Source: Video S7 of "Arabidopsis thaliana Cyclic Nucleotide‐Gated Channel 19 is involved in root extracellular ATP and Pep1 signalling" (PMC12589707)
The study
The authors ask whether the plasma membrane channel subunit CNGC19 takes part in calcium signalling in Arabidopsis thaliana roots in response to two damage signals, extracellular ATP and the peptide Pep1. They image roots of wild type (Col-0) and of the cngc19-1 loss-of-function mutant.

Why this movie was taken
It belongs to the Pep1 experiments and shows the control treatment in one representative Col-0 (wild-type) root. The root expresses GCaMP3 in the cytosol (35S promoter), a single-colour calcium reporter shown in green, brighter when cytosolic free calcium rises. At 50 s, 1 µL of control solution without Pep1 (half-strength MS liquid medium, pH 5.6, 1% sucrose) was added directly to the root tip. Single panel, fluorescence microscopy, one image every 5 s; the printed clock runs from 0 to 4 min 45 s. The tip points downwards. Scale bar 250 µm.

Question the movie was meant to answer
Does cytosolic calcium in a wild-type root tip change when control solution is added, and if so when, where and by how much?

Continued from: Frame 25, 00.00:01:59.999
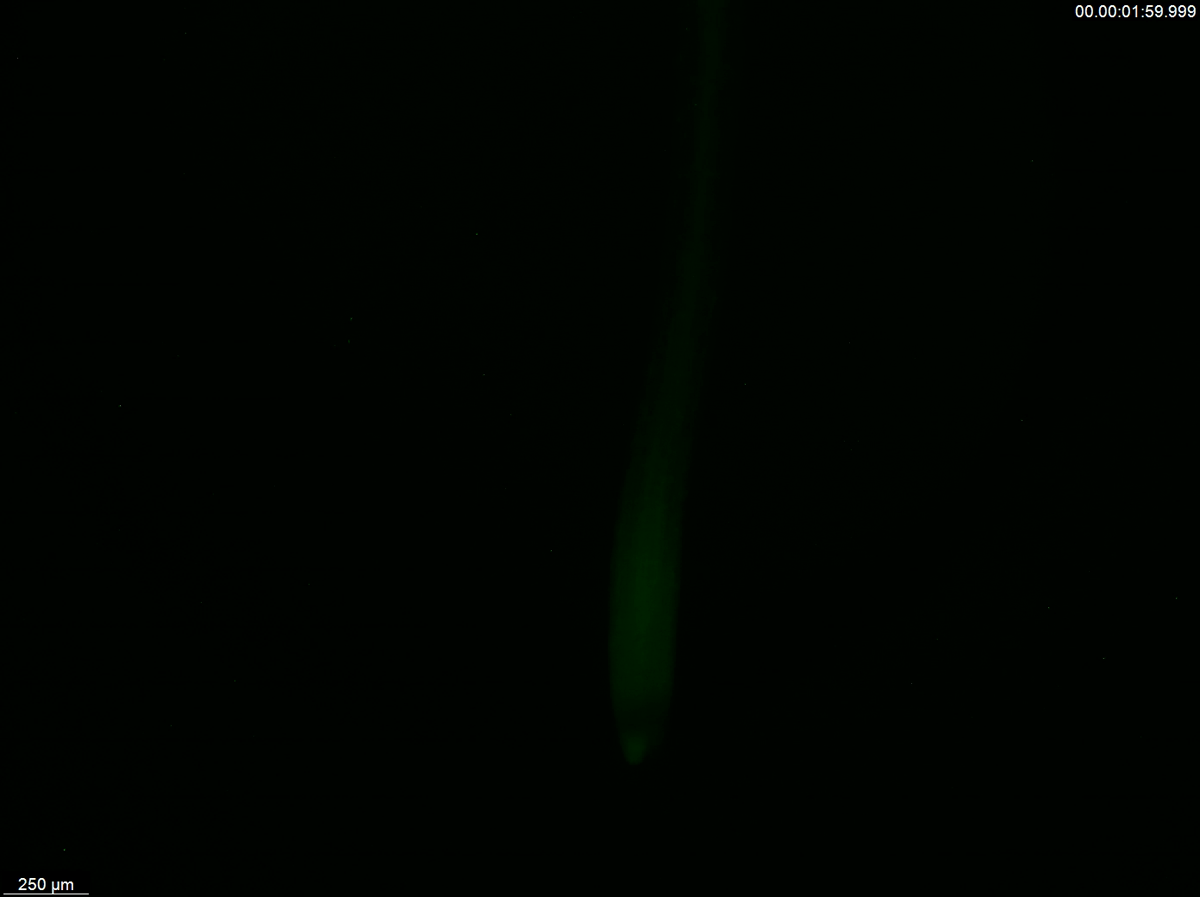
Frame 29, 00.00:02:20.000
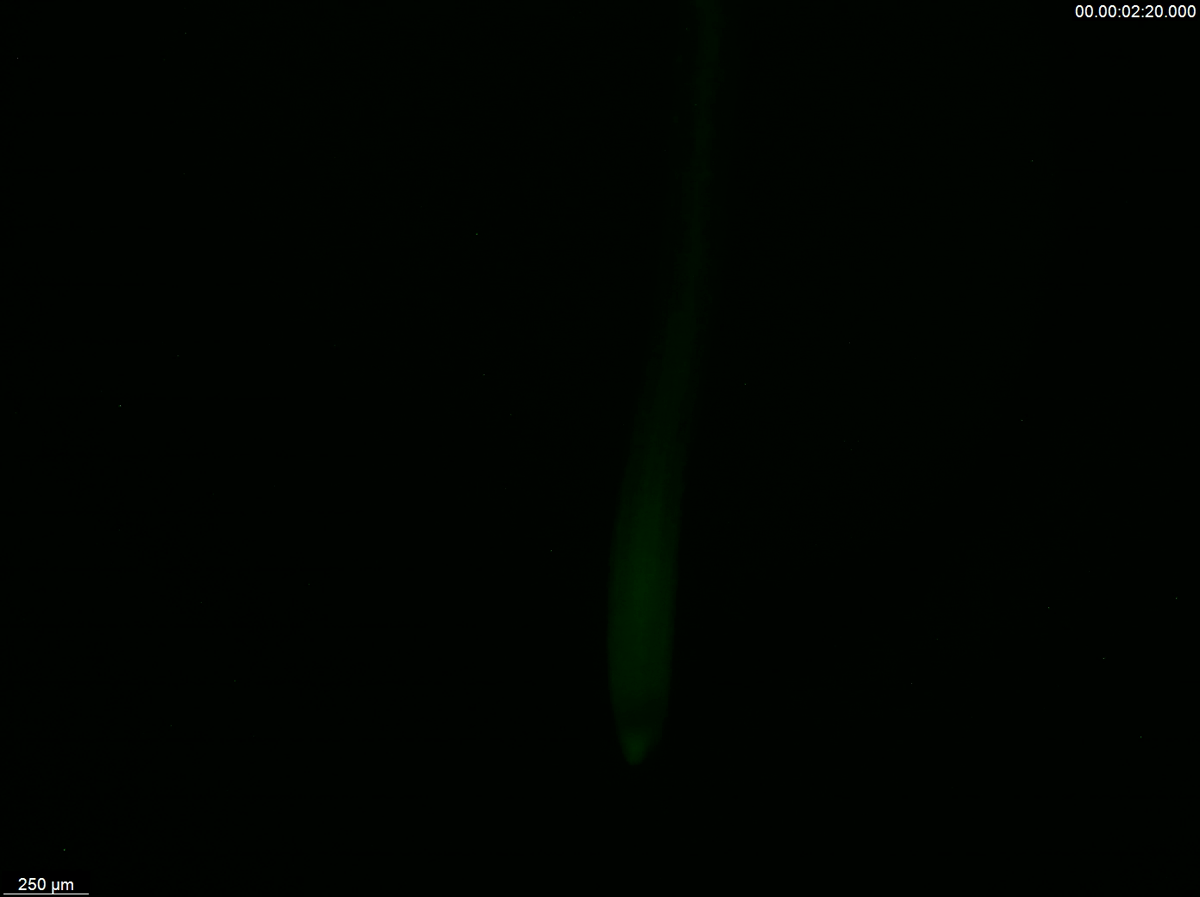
The root cells still show no late flash or shootward wave 90 s after the control solution was due, and GCaMP3 in the meristem keeps sinking, now to about a fifth above rest. The elongating cells are near rest and the cap is regaining signal as the liquid shifts. Ca²⁺ entry and removal therefore probably remain balanced. The window for a peptide response is only partly covered: in aequorin seedlings the Pep1 peak comes near 140 s (PMC5281638), and in the study's Pep1-treated wild-type root the elongating cells answer within 10 s but the cap peaks minutes later.

A quiet trace alone cannot show that these cells would have reported a rise, because nothing in this movie has yet driven a clear one. That reassurance comes from the Pep1-treated root with the same reporter, whose elongating and meristem cells brighten more than twofold.

The meristem shifts sideways by another several micrometres, part of a steady drift back toward its place before the liquid arrived. Settling liquid explains this better than bending.

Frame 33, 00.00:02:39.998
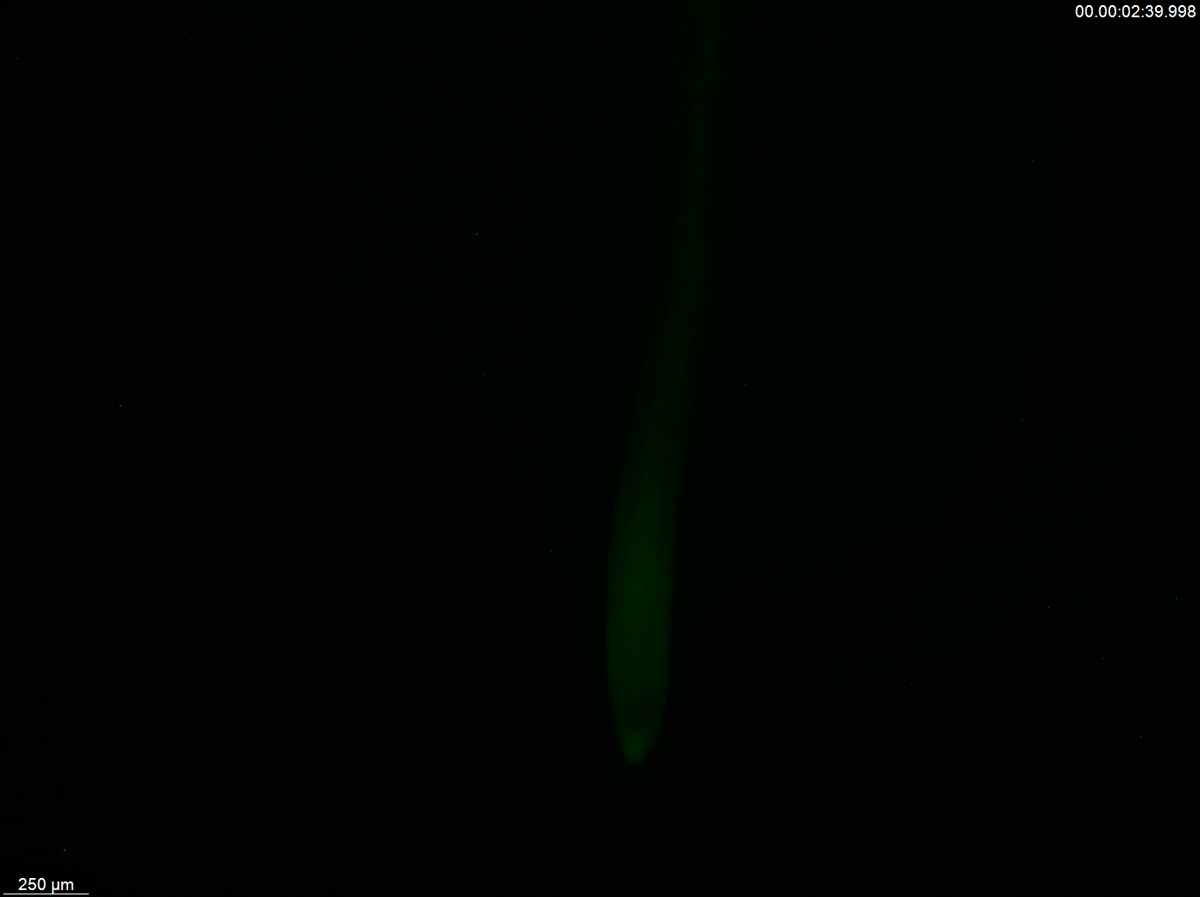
The root cells still show no sustained climb, flash or travelling wave 110 s after the control solution was due. GCaMP3 in the meristem continues to fall, to a little over a tenth above rest, and next to the cap it is within a few per cent of rest. Any disturbance from the carrier has still not produced a calcium signal distinct from the liquid's fading effect.

The clearest other change is near the cap. The dim band now lies further shootward by a few tens of micrometres, and more of the cap shows beyond it at about its earlier brightness. This is probably the liquid edge creeping along the root and uncovering cap cells, not those cells gaining calcium. A calcium wave would advance as a bright front, and osmotically triggered ones in other Arabidopsis roots travel at about 5 to 400 µm per second (PMC9871814), whereas this band has drifted by less than 1 µm per second. A small local rise in the cap cannot be excluded while the optics there are changing.

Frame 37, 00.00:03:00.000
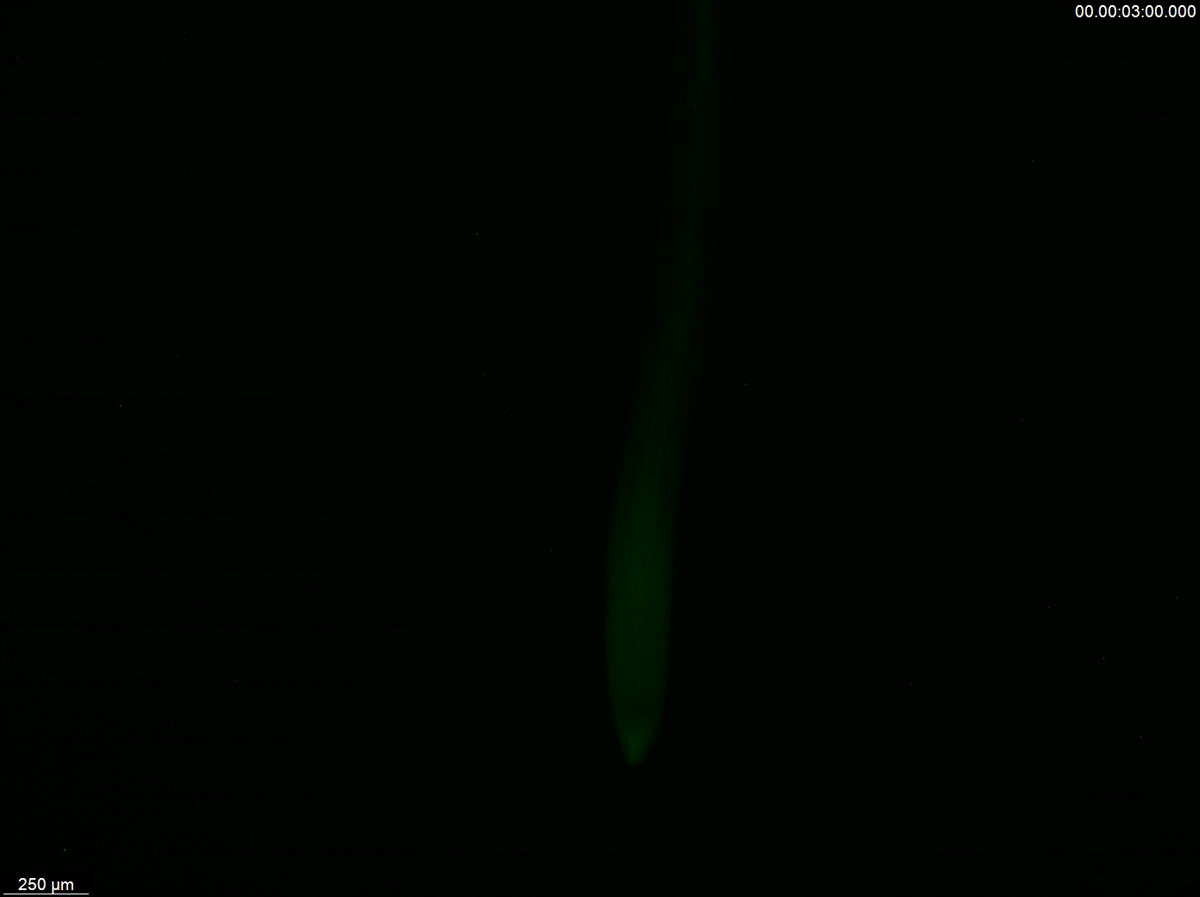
The root cells still raise no flash or shootward wave 130 s after the control solution was due. GCaMP3 in the meristem is now about a tenth above rest and still falling slowly, and the elongating cells stay within a few per cent of rest. That is the opposite of a developing response.

The cap is recovering its signal. The dim band above it has faded greatly, though it remains a little dimmer than the meristem above and clearly dimmer than the cap below, so GCaMP3 now runs nearly unbroken from meristem to extreme tip. The cells under the band brighten toward those beside them and do not overshoot, with no bright front leaving them. That is better explained by a clearing optical distortion than by Ca²⁺ entry, and cells that had burst would have lost their cytosolic reporter for good.

With the view clearer, a large, lasting rise in the cap now looks unlikely, though a brief or small one could have passed while the band lay there.

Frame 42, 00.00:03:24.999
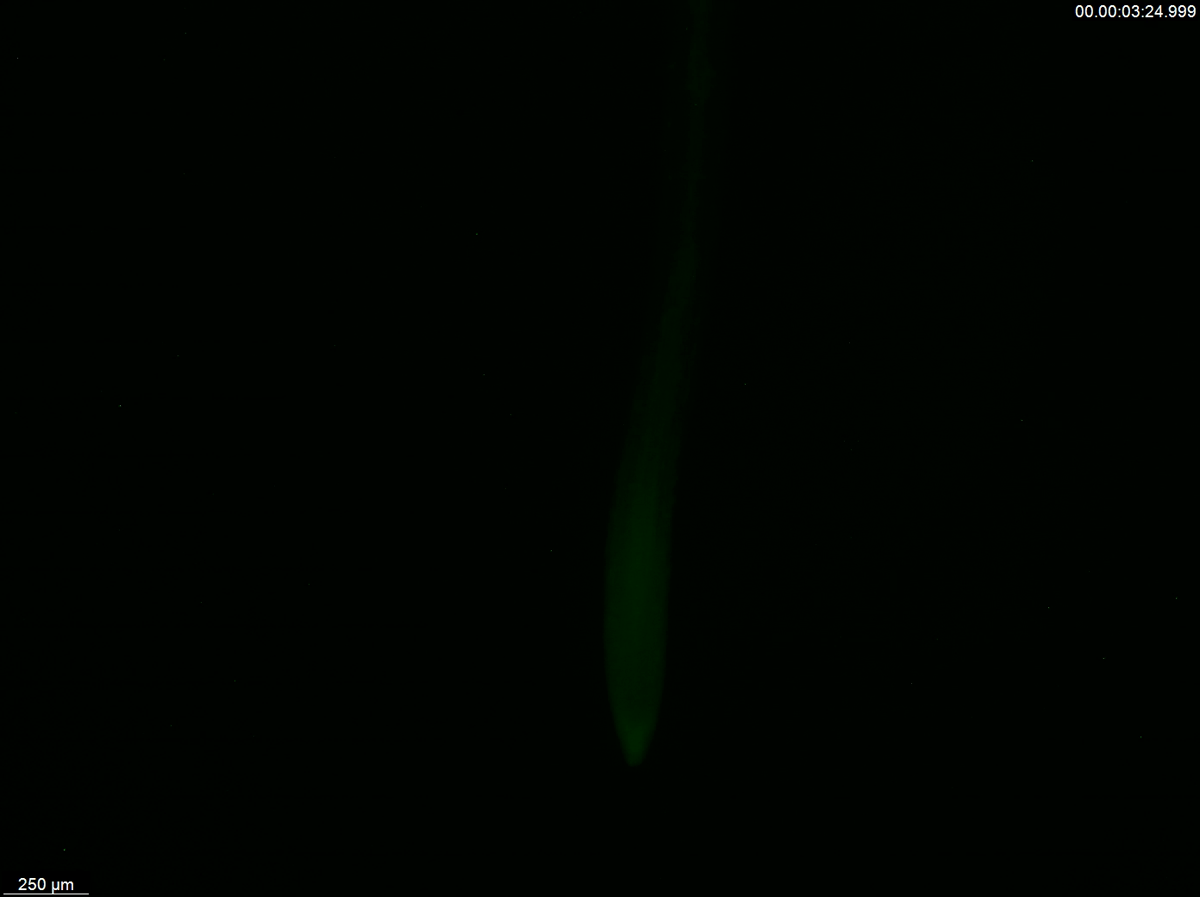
The root cells still send no flash or wave from the tip 155 s after the control solution was due. GCaMP3 in the meristem has sunk to some 7% above rest, and to rest beside the cap. The elongating cells sit a few per cent above their start, without a peak or moving front, and the liquid's residual distortion could account for that.

The dim band is nearly gone, with only a slight shading left where cap meets meristem, and GCaMP3 runs smoothly to the extreme tip. The cap cells return to within a few per cent of their starting signal without brightening beyond it, which supports a clearing liquid edge over a delayed calcium rise or lost reporter.

The extreme tip barely moves over these 25 s, but it lies roughly 20 µm beyond its starting place. Continued elongation at a few micrometres per minute would give such an advance, although the remaining liquid may still displace the image slightly.

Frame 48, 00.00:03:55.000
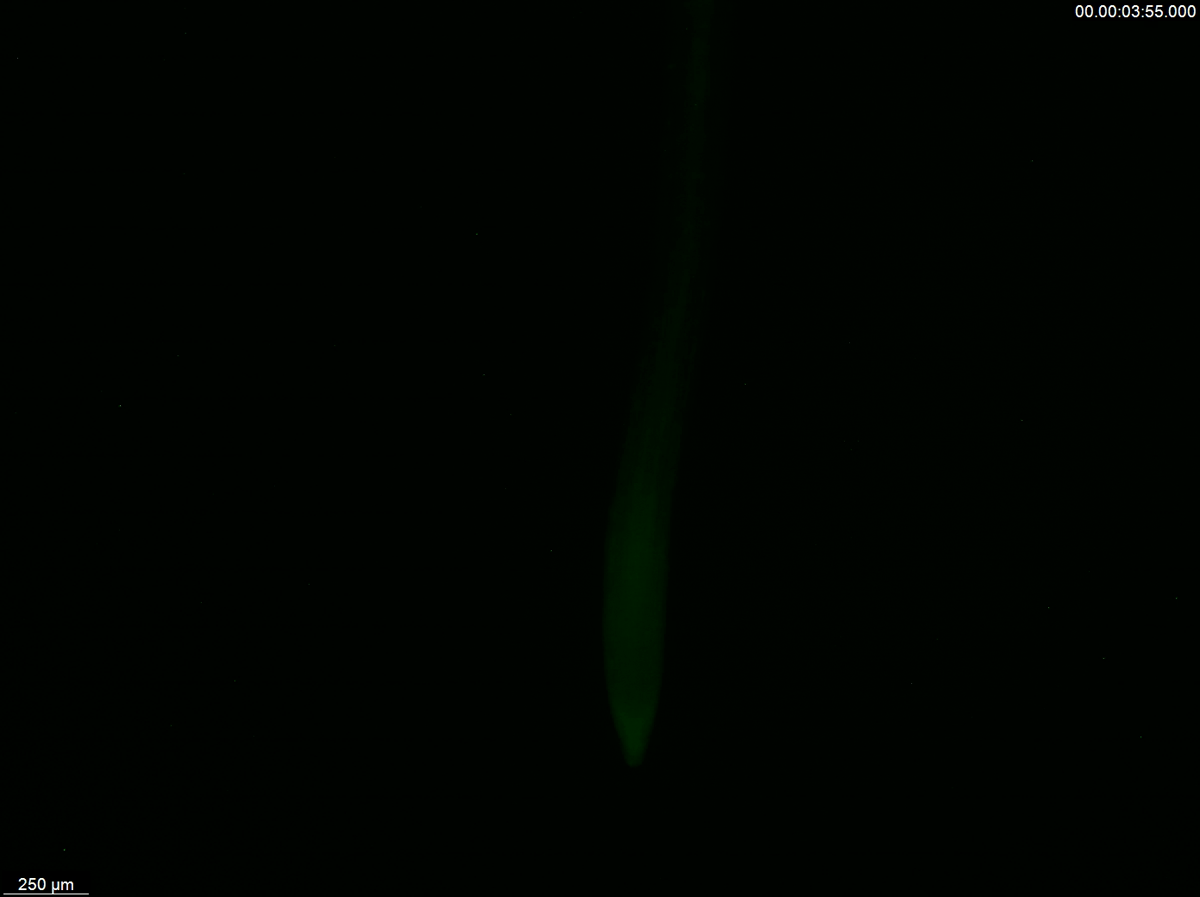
The root cells show no flash or shootward wave 185 s after the control solution was due, and GCaMP3 in the meristem is back to within a few per cent of rest. A slow, sustained rise now has little support there; what came with the liquid has left with its distortion. The elongating cells keep a slight excess of a few per cent, too small to call a response while the liquid is still shifting.

The cap completes its recovery. Its brighter cone reaches further shootward and the outline narrows where cone meets meristem, while the extreme tip barely moves. Ca²⁺ entry would brighten cells without reshaping the root's outline, so the last of the liquid edge is probably clearing from the cap. The cap cells end at their starting level, which leaves no sign of a lasting local calcium rise, although a brief earlier one could have been hidden.

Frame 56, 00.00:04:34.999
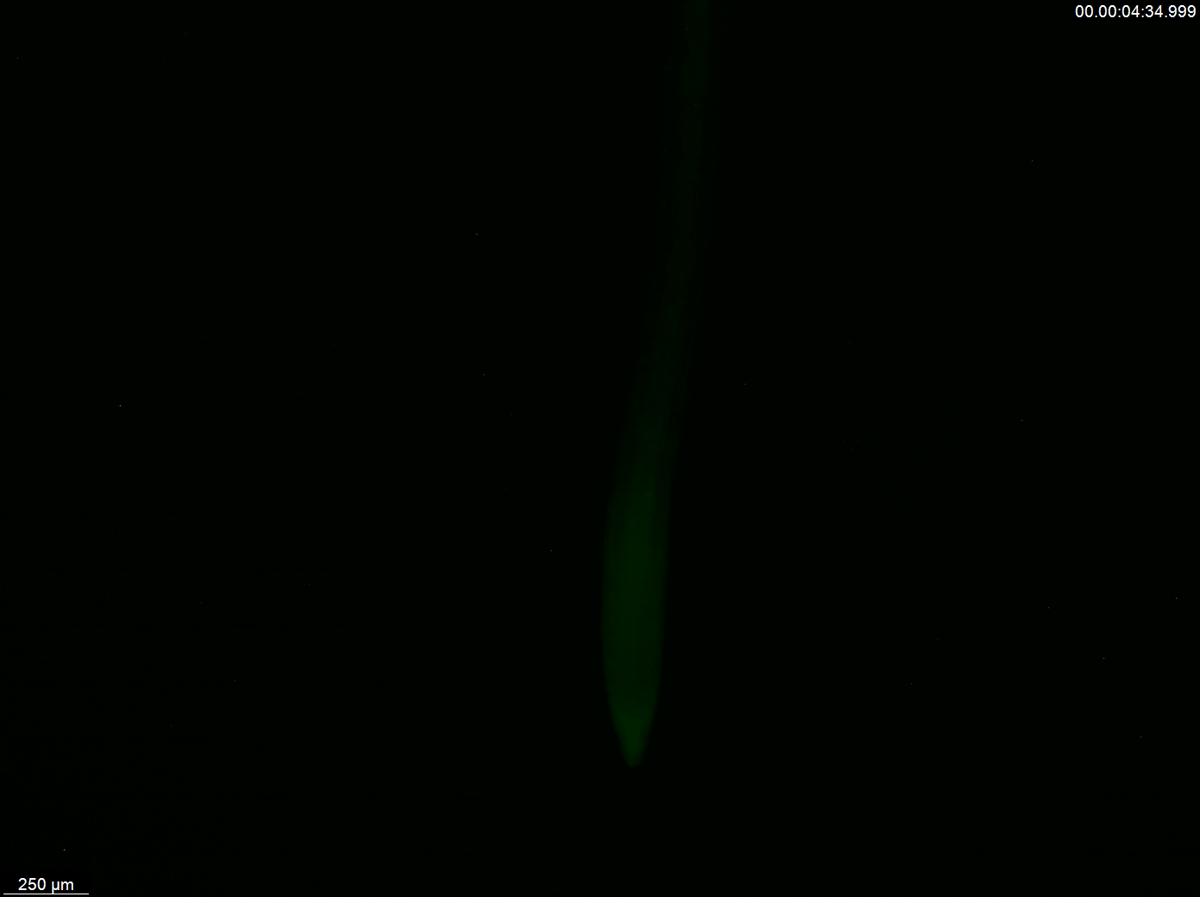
The root cells hold cytosolic calcium near rest 225 s after the control solution was due, with only 10 s of the movie left. GCaMP3 in the cap and meristem is within about 2% of its level before the liquid, and no flash or shootward wave appears. The elongating cells have lost their slight excess and now sit at or a few per cent below their start. So small a change could come from slight bleaching, focus or the liquid, and need not mean that they are exporting more Ca²⁺.

The older part of the root shifts sideways by up to about 10 µm while the extreme tip stays nearly in place. Drying or spreading liquid probably explains this, though a slight bend remains possible; if the root did bend, it was too gentle or slow to evoke a visible calcium signal.

For this root, then, contact with the carrier produces no clear tissue-wide calcium response. A strong rise in a matched Pep1-treated root could not readily be blamed on adding liquid. Whether CNGC19 carries such a rise needs the mutant comparison.

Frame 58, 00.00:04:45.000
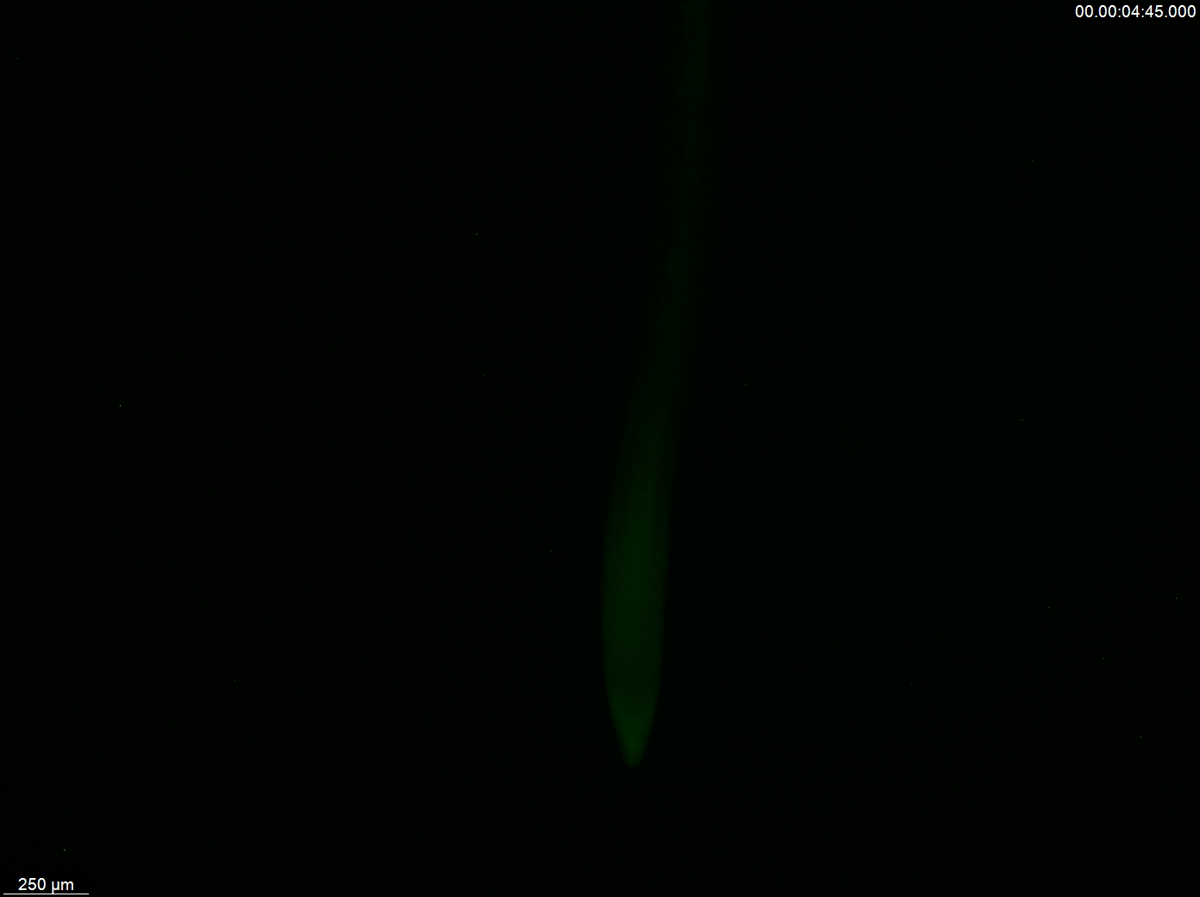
The root cells end the movie with cytosolic calcium still near rest, 235 s after the control solution was due. GCaMP3 in the cap, meristem and elongating cells does not change beyond the flicker between neighbouring images over these last 10 s, and the root neither shifts nor bends further.

Across the whole recording, the main step in brightness came with the liquid's arrival, together with an apparent widening and sideways offset of the root. The meristem gain, about a third at first, then sank over some three minutes in step with that distortion, so it is probably mostly optical. The wild-type cells therefore absorbed the carrier's touch and any osmotic or ionic shift without a clear tissue-wide calcium signal.

The root also kept elongating. From baseline to the end, the older root stays in place along its axis, the elongating cells move progressively further tipward, and the meristem and cap advance by some 22 µm, about 5 µm per minute. A weak, slowly decaying calcium rise or brief responses in single cells could still be hidden, and one representative root cannot show how much roots vary.

